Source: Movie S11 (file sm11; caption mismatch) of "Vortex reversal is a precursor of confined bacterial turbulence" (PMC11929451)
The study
The authors confine dense suspensions of swimming Bacillus subtilis (strain 1085) in 30 µm deep cylindrical PDMS wells of different radii and ask how confinement affects collective motion.

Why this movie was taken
It shows the flow in a single well, seen with a 10× objective. The well radius is unsure; the candidates are 46.7 µm (Movie S7) and 48.0 µm (companion of Movie S10). The grey image is the microscope view. Arrows are velocity vectors from particle image velocimetry, coloured by the sign of the local vorticity: yellow positive (counterclockwise), green negative (clockwise). Arrows can extend past the wall because of the PIV box size and smoothing. Recordings were made at 50 frames per second for 150 s; Movies S6-S8 play at 4× real speed. No clock is printed. Scale bar 20 µm.

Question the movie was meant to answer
How is the bacterial flow organised in a well of this size, and how does it behave over time?

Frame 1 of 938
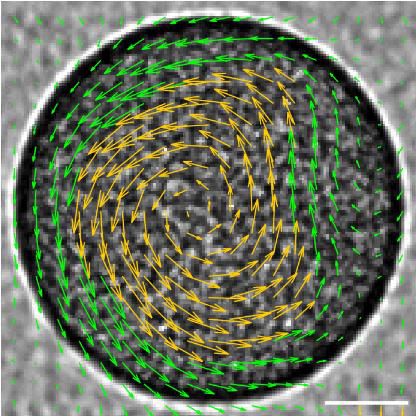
Thousands of rod-shaped *Bacillus subtilis* share this shallow well, each driven by a rotating bundle of flagella. A swimming cell pushes fluid out fore and aft (a "pusher"), and in dense suspensions hydrodynamic and steric interactions are known to align neighbours into jets and swirls tens of micrometres wide. In unconfined suspensions these swirls keep forming and breaking up, as bacterial turbulence. A circular wall can steady them by forcing the flow to curve, and small wells typically hold one lasting vortex [PMC6203773]. The experiment asks what happens as the well grows relative to the swirl size; by the scale bar this one is about 46.9 µm in radius, which fits the 46.7 µm candidate better than the 48.0 µm one.

At this moment the population is organised into one well-spanning counterclockwise vortex, with nearly still fluid at its core and fast flow around it. The negative vorticity in the outer band is mostly not a counter-rotating vortex: cells there still travel counterclockwise, but the flow slows toward the wall, and that shear reverses the vorticity's sign. The vortex is lopsided, however. Its stream cuts inside the right-hand wall, leaving a sluggish, poorly aligned pocket, perhaps an early sign of instability. One frame cannot show whether this rotation persists.

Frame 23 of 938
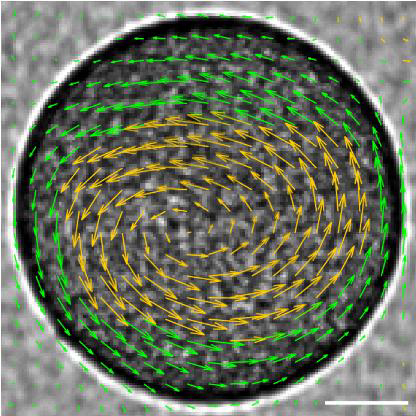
The population keeps its single counterclockwise vortex, so the rotation persists for about 3.5 s. The collective flow is modest for a dense suspension, about 15 µm/s halfway out from the centre, so one turn there takes roughly 11 s and the cells have circled only about a third of the way round. The sluggish pocket has been drawn back into circulation: cells there now stream along the wall. This weakens my guess that it was an early sign of instability. Probably the neighbouring stream turned the poorly aligned cells and the wall guided them round.

The vortex is not rigid, though. Shortly before this frame, cells slowed over much of the well and the stream lost its smooth curve on one side, yet the circulation recovered within about a second without reversing. It is now stretched into an oval, with slower flow along a different stretch of wall. Competing local alignment probably keeps distorting the flow, while confinement restores one circulation; no opposing vortex has formed.

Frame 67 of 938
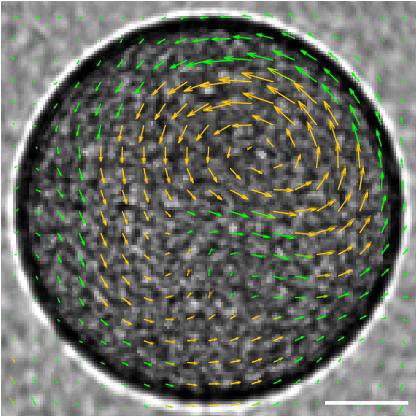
The single counterclockwise vortex held for most of this interval and then began to lose its grip on the well. For roughly 5 s (0.16 s per frame) cells circulated fast, while the core wandered and the oval changed its orientation. Net circulation then fell to about a third over roughly 2 s. By now the vortex has shrunk toward the upper right, and part of its returning stream cuts through the middle of the well instead of following the lower wall.

Below that stream cells move slowly and incoherently. The negative vorticity there mostly reflects shear beside the stream; I see no clear clockwise vortex, and flow along the lower wall still runs counterclockwise, though weakly. The cells are probably still swimming: aligned pushers are known to be unstable to bending, so the stream may have buckled, leaving neighbours pointing different ways and their pushes cancelling. Flow tilting into the 30 µm depth could also lower the measured speed. This disruption is larger than the earlier dip, so the single vortex looks only marginally stable here.

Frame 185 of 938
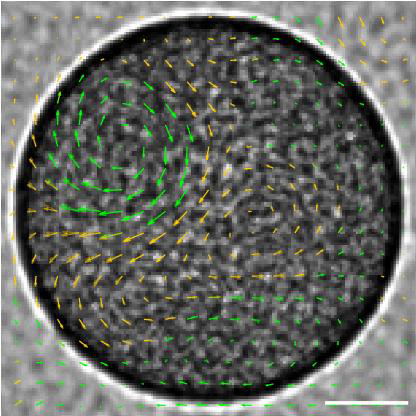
The population has reversed its rotation. The stumble I described did not itself end the vortex: within about 3 s counterclockwise flow filled the well again, though it then weakened and recovered repeatedly and never regained its first strength. About 10 s into this roughly 19 s interval, the stream still climbed the right wall, but cells at lower left formed a jet away from the left wall, with clockwise vorticity beside it. Circulation then weakened, flow along the left wall turned upward within about another 1.5 s, and, after counterclockwise patches had come and gone, a clockwise vortex spanned the well about 5 s after that.

Probably the bending instability of aligned pushers pulled the stream off the wall, and the opposing swirl seeded there took over. Neither direction is locked in, as a circular wall steadies either one.

The clockwise state is already failing: its vortex has shrunk to the upper left, and a jet crosses to the left wall and splits, feeding weaker counterclockwise flow below and to the right, so the two directions now nearly cancel. This unequal pair resembles the earlier breakdown in mirror image, so another reversal is possible, but one cannot show whether reversals are regular.

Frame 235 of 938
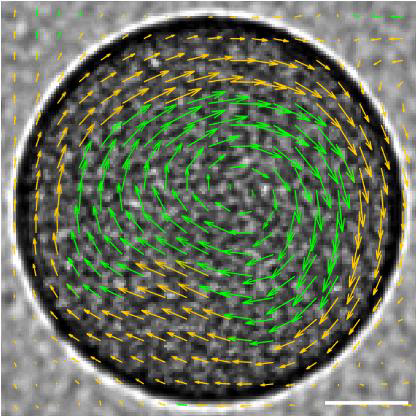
The population reversed twice more and then settled, for now, into a strong clockwise vortex. The weaker counterclockwise flow of the unequal pair took over within about 1.3 s, sweeping left across the top of the well and down its left side. It lasted no more than about 3 s: flow on the left soon turned upward, with a downward jet to its right, and clockwise circulation then spread across the well.

That vortex nearly stalled about 5 s into this roughly 8 s interval, leaving mainly a weak leftward band in the lower half. Clockwise flow regrew from there, so a stall need not cause reversal; probably the surviving aligned stream biased which direction returned. Cells now move fast around a core displaced to the right, while the outer band's positive vorticity again reflects slowing near the wall.

The brief counterclockwise spell, against the long first one, argues against a regular reversal rhythm so far. Competition between swirls of opposite spin probably sets the direction, with the wall stabilising whichever fills the well.

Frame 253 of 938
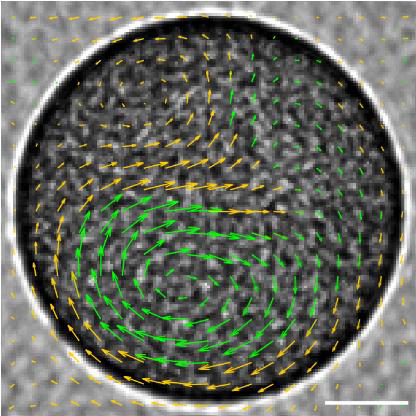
The clockwise vortex survives, but the population cannot keep it filling the well. Over about 1.5 s it shrank toward the upper right, leaving cells at lower left slow and disordered, then expanded across the well again within about another 0.7 s. It has now contracted into the lower left, the very region that was quiet, so those cells had probably lost common alignment rather than stopped swimming. Its core went from upper right, down the right side and across to lower left, moving around the well in the vortex's own direction. The core covered roughly 35 µm in about 1.3 s, faster than the measured flow, so the stream probably does not simply carry it; alignment may be shifting from one group of cells to the next.

The returning stream has meanwhile left the upper wall and crosses mid-well as a jet. Part turns down into the vortex; part bends upward and then left along the top wall, forming a weak counterclockwise swirl at upper left. Bending of the aligned stream probably produced this split. The unequal pair resembles the one before an earlier reversal, but a similar distortion could also heal.

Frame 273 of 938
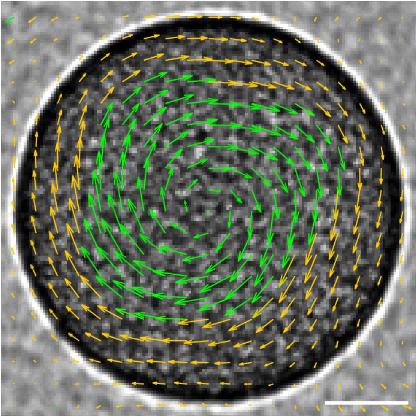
The population heals this distortion without reversing: the clockwise vortex again fills the well, now nearly round and with its core close to the centre. First, though, the split deepened. Within about 1 s the jet ran straight across mid-well, and the counterclockwise swirl widened over the upper half while the clockwise one below weakened, leaving two opposed swirls sharing one stream.

The tie broke about half a second later, when the jet tilted down toward lower right. Its cells then fed the clockwise vortex, and the upper swirl lost its supply and faded into slow, disordered flow at upper right. Over roughly the next second the vortex spread up through that region, first as a tall oval, then rounding out.

So an unequal pair does not commit the flow to reversal. Which way the shared jet bends probably decides the winner, and small differences in local alignment could tip it, which would make reversals irregular.

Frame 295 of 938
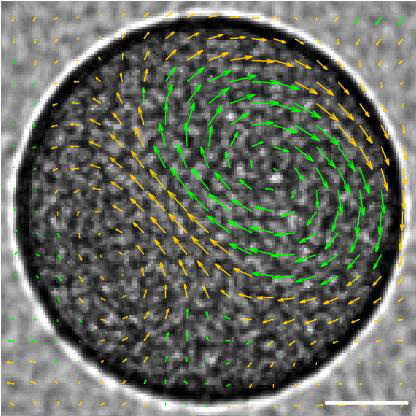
The rounded vortex was only a brief state: the population stays clockwise but cannot hold a centred circulation for even a second or so. Within about 1.3 s the stream left the right wall and the vortex contracted into the upper left, while cells elsewhere slowed, a weak clockwise swirl appeared at lower right and weak counterclockwise flow opened at lower left. Net circulation fell almost to zero. Within about another second one tall clockwise loop linked both clockwise regions, perhaps by merging, since swirls of the same sign can join without a contest over direction.

It then contracted again, and its core passed over the top to the upper right, roughly a quarter turn in 1.3 s. The shift follows the vortex's own direction, but the flow itself turned far less in that time, which again argues against the stream simply carrying the core.

The returning stream now crosses toward the upper left and splits: most cells feed the strong vortex, while others turn left into a faint counterclockwise swirl on the left. That rival is far weaker than the earlier evenly matched one, so healing seems likelier than reversal.

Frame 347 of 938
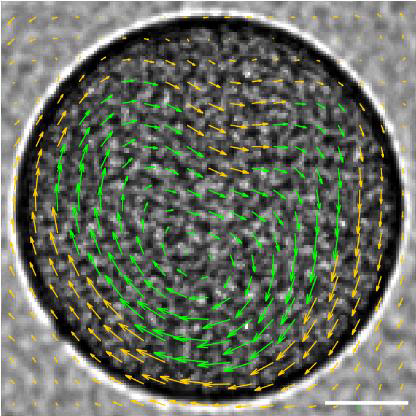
The population stays clockwise through this roughly 8 s interval, but only after a contest I had not expected. The faint rival on the left did not simply fade: within about 0.6 s it strengthened into a counterclockwise swirl over the left and lower well, nearly matching the clockwise vortex on the right across a shared upward jet, and net circulation fell almost to zero. Over about another 1.3 s the clockwise vortex strengthened, the rival faded, and clockwise flow filled most of the well. That expansion failed within about a second. The vortex retreated to the upper right, counterclockwise flow briefly returned at lower left, and flow weakened across the well about 5 s in, with a weak clockwise swirl at lower left. Strong clockwise circulation filled most of the well again about 1.5 s later. Same-spin flow surviving on both sides probably biased that recovery, as in the earlier stall.

The core lingered at upper right, then crossed near the centre to lower left, so it has no fixed path around the well.

Cells now circulate fast along the lower wall, but the upper stream sags inward and kinks, leaving slow cells beneath the top wall. The positive vorticity inside that kink reflects its opposite curvature, probably renewed bending; no opposing swirl has formed.

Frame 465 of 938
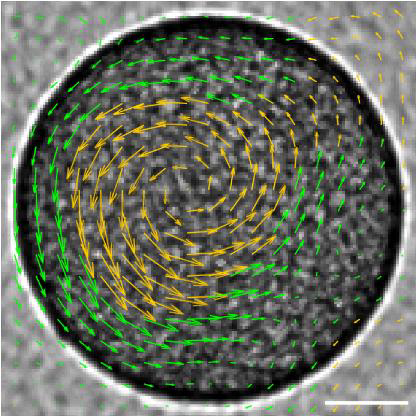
The population has reversed again, and counterclockwise rotation is now well established. The kinked upper stream healed first: about 3 s into this roughly 19 s interval, cells circulated fast clockwise around a core just below centre. Flow then weakened over about 3 s, most strongly on the right and in the middle, leaving faint clockwise flow at upper left and along the walls. Within another 3 s a jet rose through the right half and turned left across mid-well, driving a counterclockwise vortex in the lower half while cells above stayed slow. That vortex soon filled the well.

The flow surviving the slowdown was clockwise, which weakens my idea that it biases the direction of recovery. Probably newly aligned cells on the disordered right side formed the jet that tipped the balance.

The new vortex then stretched tall and has contracted toward the upper left. Its stream leaves the lower wall, and sluggish cells at lower right drift weakly backward along the wall, perhaps an opposing swirl's seed, though similar pockets have healed.

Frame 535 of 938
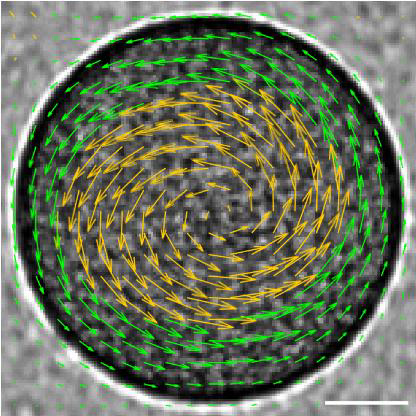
The population keeps its counterclockwise rotation through this roughly 11 s interval, and the backward drift at lower right did not grow into a rival. Within about 2 s the vortex contracted into the lower half, leaving cells above it slow and disordered. It then stretched into a tilted oval, gathered toward the upper right and spread back across the well. The slow region and the strongest circulation thus shifted around the well counterclockwise, again in the vortex's own direction but at roughly twice the pace of the flow. The stream alone therefore cannot be carrying the distortion; the loss and recovery of alignment probably pass from one group of cells to the next.

Flow then weakened almost everywhere, yet cells kept circulating in one connected loop, and within about 2 s they were moving fast around a near-central core. Because the direction of circulation survived this slowdown, loss of speed alone does not trigger reversal. Probably cells became less well aligned, or tilted into the depth, without an opposing jet forming. Wall-guided flow now extends around nearly the whole perimeter, though earlier full-well states were short-lived.

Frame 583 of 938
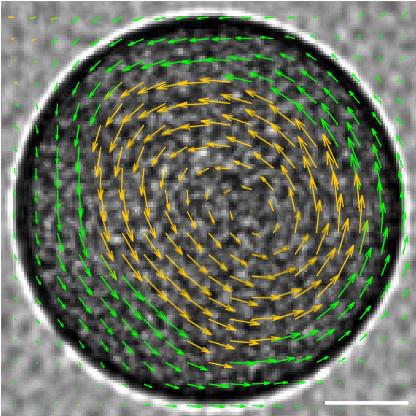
The population now holds its full-well counterclockwise vortex for most of a roughly 8 s interval, so this centred state outlasts the rounded one that failed within about a second. The core wanders only slightly around the well's centre, with no steady direction, which gives no support to the idea that an off-centre stream carries it around. About 2.5 s in, cells along the right wall slowed as the stream pulled inward, but fast flow returned there within about 1.3 s, and no opposing swirl formed. A single loop following most of the wall probably leaves little disordered space where a rival could grow.

By the end cells move more slowly over much of the well, and the core has shifted toward the upper right. The descending stream now cuts straight across the lower left, with slower cells between it and the wall still moving counterclockwise. Probably the aligned stream is bending off the wall again; similar distortions have healed before.

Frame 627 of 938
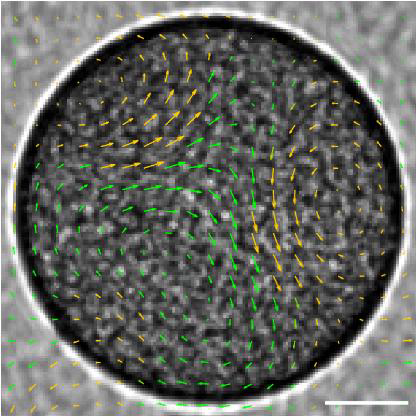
The population has lost its counterclockwise vortex, and no single rotation has yet replaced it. The lower-left distortion deepened, then healed within about 2.5 s. But cells along the right wall slowed, and a second later the stream cut from lower left to upper right, confining strong circulation to the upper left and leaving disordered cells below. Flow then nearly stalled everywhere. A weak, stretched counterclockwise loop returned, so again the stall itself kept the old direction; the break came in roughly the next second, when flow along the left wall turned upward.

Cells now enter the well as a jet from the left. Most turn down through the middle and back along the lower wall, forming a clockwise swirl at lower left; the rest bend upward into a weak counterclockwise swirl at upper left, and another lies along the right wall. Probably weakened alignment let a newly bent jet redirect the flow. Three competing swirls suggest the well is wide enough to escape single-vortex order briefly; a reversal is possible but not yet established.

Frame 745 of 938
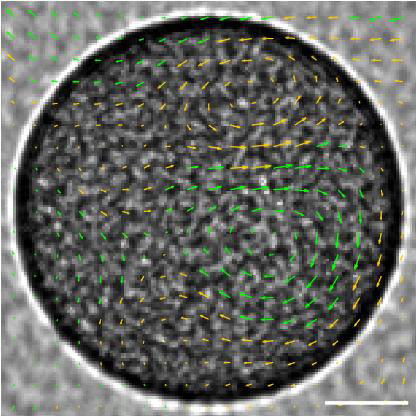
The population reversed again, but not out of the three-swirl state: net flow leaned clockwise for about a second, then a counterclockwise swirl in the lower well grew to fill the well within about 3 s, so that disorder healed. About 6 s into this roughly 19 s interval the vortex had drawn into a tall oval on the right, leaving slow cells along the left wall. Some 3 s later a jet ran from the left toward the upper right and split, feeding a counterclockwise swirl at upper left and a larger clockwise one that turned down the right wall. Within another 3 s the clockwise swirl dominated as a strong vortex. As before, the side onto which the shared jet bends probably wins.

This direction has not settled either. Cells slowed until, about 15 s in, net circulation had almost vanished; clockwise flow then refilled most of the well in little more than a second, and within about another 1.3 s nearly stalled everywhere. The clockwise vortex has now shrunk to the lower right. A weak counterclockwise swirl above shares its jet, while cells on the left drift slowly downward. Alignment has probably weakened across the well, leaving the outcome open: this state could heal or reverse.

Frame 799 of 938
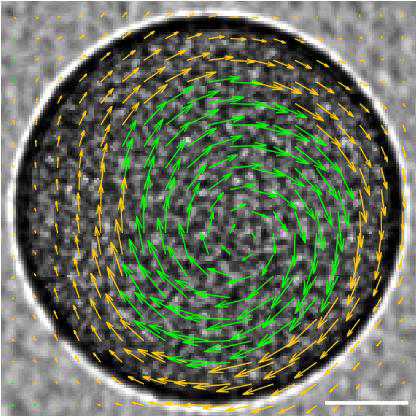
The population reverses briefly and then reverses back: the clockwise vortex now fills the well with fast flow, its core just below and right of centre, but for about 3 s in between the net circulation was counterclockwise. Over this roughly 8.5 s interval, the clockwise vortex first regrew within about 1.5 s to occupy the right two-thirds, with cells veering off its rising stream toward the left wall. Flow then weakened almost everywhere, leaving a weak clockwise swirl on the left. Within about 0.6 s a counterclockwise swirl opened in the lower half and spread over much of the well beside a jet rising through it, confining clockwise flow mainly to the right.

That swirl nevertheless collapsed within less than a second, while a weak clockwise swirl gathered in the lower half and then spread across the well in about 2 s. This weakens my idea that the side onto which the jet bends wins: here the swirl that held most of the well lost. Such rapid swings probably reflect cells losing and regaining common alignment rather than changing their swimming power. Perhaps the weaker clockwise flow surviving along the right and lower walls seeded the recovery.

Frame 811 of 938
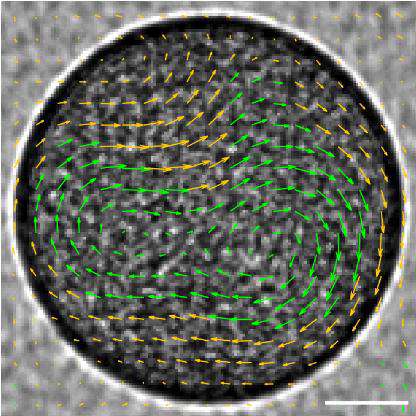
The population keeps its clockwise rotation through this roughly 2 s interval but cannot hold the full-well vortex. For about the first second cells circulated fast, and as the core drifted left past the centre, the sluggish flow along the left wall sped up until the loop followed nearly the whole perimeter. Flow then weakened and the core shifted toward the upper right. Within about another half second the stream climbing the left wall peeled away and turned right across the well, stretching the vortex into a wide oval with a long, nearly still core.

The crossing stream now bends upward in mid-well before rejoining the descending flow on the right. The positive vorticity there reflects that opposite curvature and slowing toward the top wall; no opposing swirl has closed. Probably the aligned pushers have buckled again, the cells beneath the top wall having lost common alignment. Similar kinks have healed before, so reversal is not yet indicated.

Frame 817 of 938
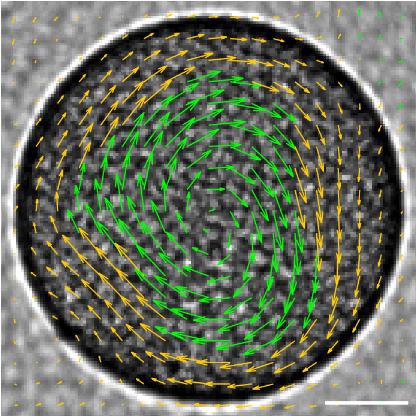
The population heals the kink within about a second, and clockwise rotation again occupies most of the well. The upward bend in the crossing stream vanished almost at once, leaving one smooth oval loop. Flow then sped up strongly as cells beneath the top wall joined it, and the long, nearly still core shrank to a small one near the centre.

The oval turned as it recovered: its long axis swung from horizontal to steeply tilted, clockwise like the flow itself, while the vortex became rounder. The slow pocket shifted likewise, from beneath the top wall to the upper right, where cells are only partly back in motion. The oval turned by well over 45° while the flow halfway out turned only about 25°, so circulating cells cannot simply have carried it round. Probably cells beside the strong stream realigned in turn as the healing spread; the rapid gain in speed fits restored alignment better than stronger swimming.

The stream still cuts straight across the lower left, leaving slower cells near the wall, but they too move clockwise, so no rival has formed.

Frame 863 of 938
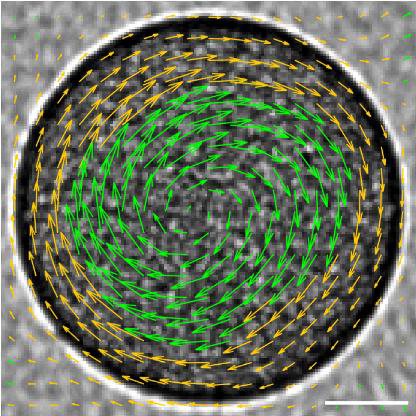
The population holds its clockwise vortex across nearly the whole well through this roughly 7.5 s interval, approaching the length of the earlier counterclockwise full-well spell. Neither direction of rotation therefore seems clearly favoured by the wall.

The vortex still deforms. Within about 1.3 s cells along the right wall had slowed and the core had dropped below centre; a second later the loop was an oval stretched from lower left to upper right. It rounded out, then about 6 s in stretched the other way, leaving slow cells at lower left, before rounding again within about 1.3 s. The core stayed near the centre, and I see no opposing swirl or crossing jet. Probably bending keeps distorting the aligned stream, but the strong stream beside each slow pocket realigns its cells before a rival can form.

Flow is now fast and almost concentric, slower only near the lower-right wall. Such order has broken down before, so this is probably a long-lived spell, not a permanent state.

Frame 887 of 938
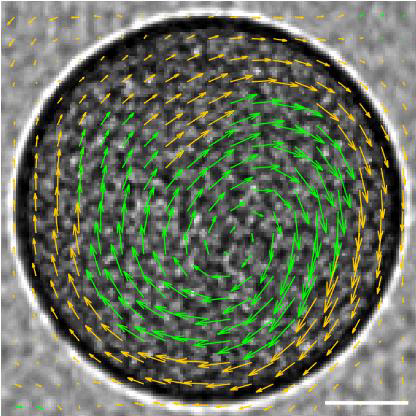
The population extends its clockwise full-well spell by most of this roughly 4 s interval, so the spell now about matches the earlier counterclockwise one, each lasting some 10 s, but the vortex is again becoming lopsided. For about the first 1.3 s cells circulated fast around a near-central core. The loop then stretched into a tilted oval and cells at lower left slowed. The slow region next lay along the left side and now occupies the upper left, while the core shifted from just above centre to the right and then to lower right.

Over the last 1.3 s the slow region moved clockwise by about 50°, close to the pace of the flow itself, so here circulating cells could be carrying the distortion, though earlier ones moved faster than the flow. The fastest stream now descends on the right, and the stream on the left cuts diagonally toward the upper right.

Cells at upper left have slowed but still share a clockwise heading. The positive vorticity reaching inward there reflects shear beside the faster inner stream, not a rival swirl. Probably alignment is weakening locally, and it may heal as before.

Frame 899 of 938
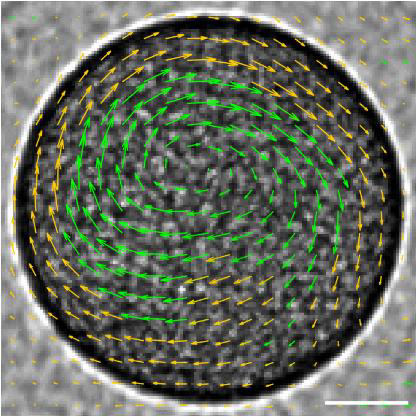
The population keeps its clockwise vortex, but the weakness at upper left does not simply heal: it travels around the well. Over roughly 2 s, cells at upper left sped up while those at upper right and then along the right wall slowed, and the slow region now occupies the lower right. The core moved in step on the opposite side, passing below the centre, to the left and then above it. Both covered about half a turn in the flow's own direction, in a time in which the cells' own circulation, which slowed, would cover only about an eighth of a turn. The distortion therefore runs ahead of the cells, like a wave passing through the population, rather than being carried by them.

Midway, flow on the right weakened sharply and the crossing stream kinked, yet no opposing swirl closed, and fast flow soon returned along the upper left and top. Probably the strong stream realigns cells at one edge of the pocket while neighbours at the other edge lose alignment, so the disorder moves on. Cells at lower right still drift mostly clockwise; the positive vorticity there reflects shear. The vortex is off-centre but not yet threatened.

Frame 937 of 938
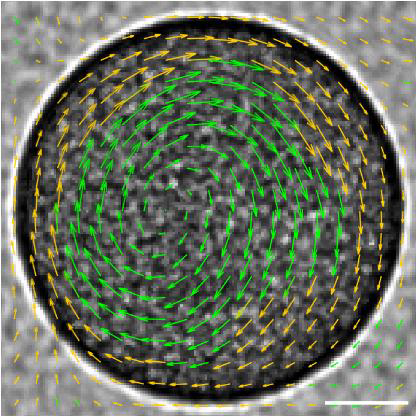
The population keeps its clockwise vortex to the end, but the travelling distortion does not become a steady rhythm. For about the first second the slow region moved on from lower right to lower left while the core shifted to the upper right, both in the flow's own direction. The vortex then largely filled the well, stretched into a tilted oval and, about 4 s in, weakened and shrank to the left. Cells along the right stayed slow for about another second while the stream descended inside them, yet no strong opposing swirl formed. Within roughly 1 s fast flow filled the right side again. Probably the surviving stream realigned those cells before a rival could organise.

Across the movie the net circulation reversed seven times into a direction that lasted about 3 s or longer, at irregular intervals, besides one flip of about a second and many distortions that healed. This well thus seems marginal: a single vortex is the preferred state, but bending of the aligned cells probably disrupts it repeatedly, and the wall stabilises either direction without fixing it.

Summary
Swimming *Bacillus subtilis* push fluid fore and aft and align with neighbours, so a dense population generates jets and swirls. A well about 47 µm in radius bends these into one vortex, but bending of the aligned stream probably keeps disrupting it. The movie spans 150 s; flow in the strong early vortex was about 15 µm/s halfway out, or one turn in roughly 11 s.

The population began counterclockwise and recovered from a partial breakdown near 11 s (frame 67). Net circulation turned clockwise near 22 s, counterclockwise for about 3 s from 28 s, and clockwise again near 32 s. The flow then healed repeated distortions, including nearly matched opposed swirls near 41 s and 48 s, before turning counterclockwise near 64 s. A centred vortex filled the well at about 85-95 s. Three swirls competed near 100 s (frame 627), with net flow clockwise for about a second; counterclockwise flow returned, then gave way to clockwise near 108 s. Counterclockwise flow took over once more for about 3 s from 123 s, before the population turned clockwise near 126 s and stayed so to the end, filling the well at about 132-142 s.

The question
In this well the bacteria mostly form one vortex spanning much or all of the space, but it is unsteady. It shrinks, stretches, shifts off-centre and sometimes gives way to opposed swirls sharing a jet. Net circulation reversed seven times into a direction lasting about 3 s or longer, two of these spells being only about 3 s, with many more distortions that healed.

The movie answers the question clearly for this well: frames 1 and 535 show counterclockwise order, 937 clockwise order, 253 and 627 competing swirls, and 811 a kinked stream that healed. Its measured radius, 46.9 µm, fits the 46.7 µm reversing well. Companion movies help with size: the 44.6 µm well kept a counterclockwise vortex throughout, while in a larger well, apparently the 48.8 µm one, the sign at the core changed about 25 times, against nine here. With one well of each size these place the loss of steady rotation within a few micrometres but cannot fix a threshold, and seven reversals are too few to establish their statistics.

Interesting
1. Stalling does not by itself decide reversal. Flow often nearly stopped and recovered the same direction, while the reversals followed most closely involved a new jet between opposed swirls. Jet geometry may matter more than lost speed. Moderately sure; which side wins was not predictable, and one swirl that held most of the well still lost near 126 s. Test: score every stall and jet in many wells against the outcome.

2. Distortions sometimes travel around the well in the flow's direction but faster than the cells. In frames 887-899 slow pocket and core each covered about half a turn in 2 s, roughly four times the flow's own rate, so lost alignment probably spreads as a wave rather than being carried. Fairly sure of that episode, unsure it is general, since one distortion kept pace with the flow and the core also wandered without direction. Test: track the phase of the distortion against flow speed in long recordings.

3. Slow pockets regained fast flow within about a second, suggesting cells lost common alignment, not motility. Plausible but unproven: flow tilting into the depth could also look slow. Test: track sparse fluorescent cells at several depths, measuring individual orientation and swimming alongside the flow.

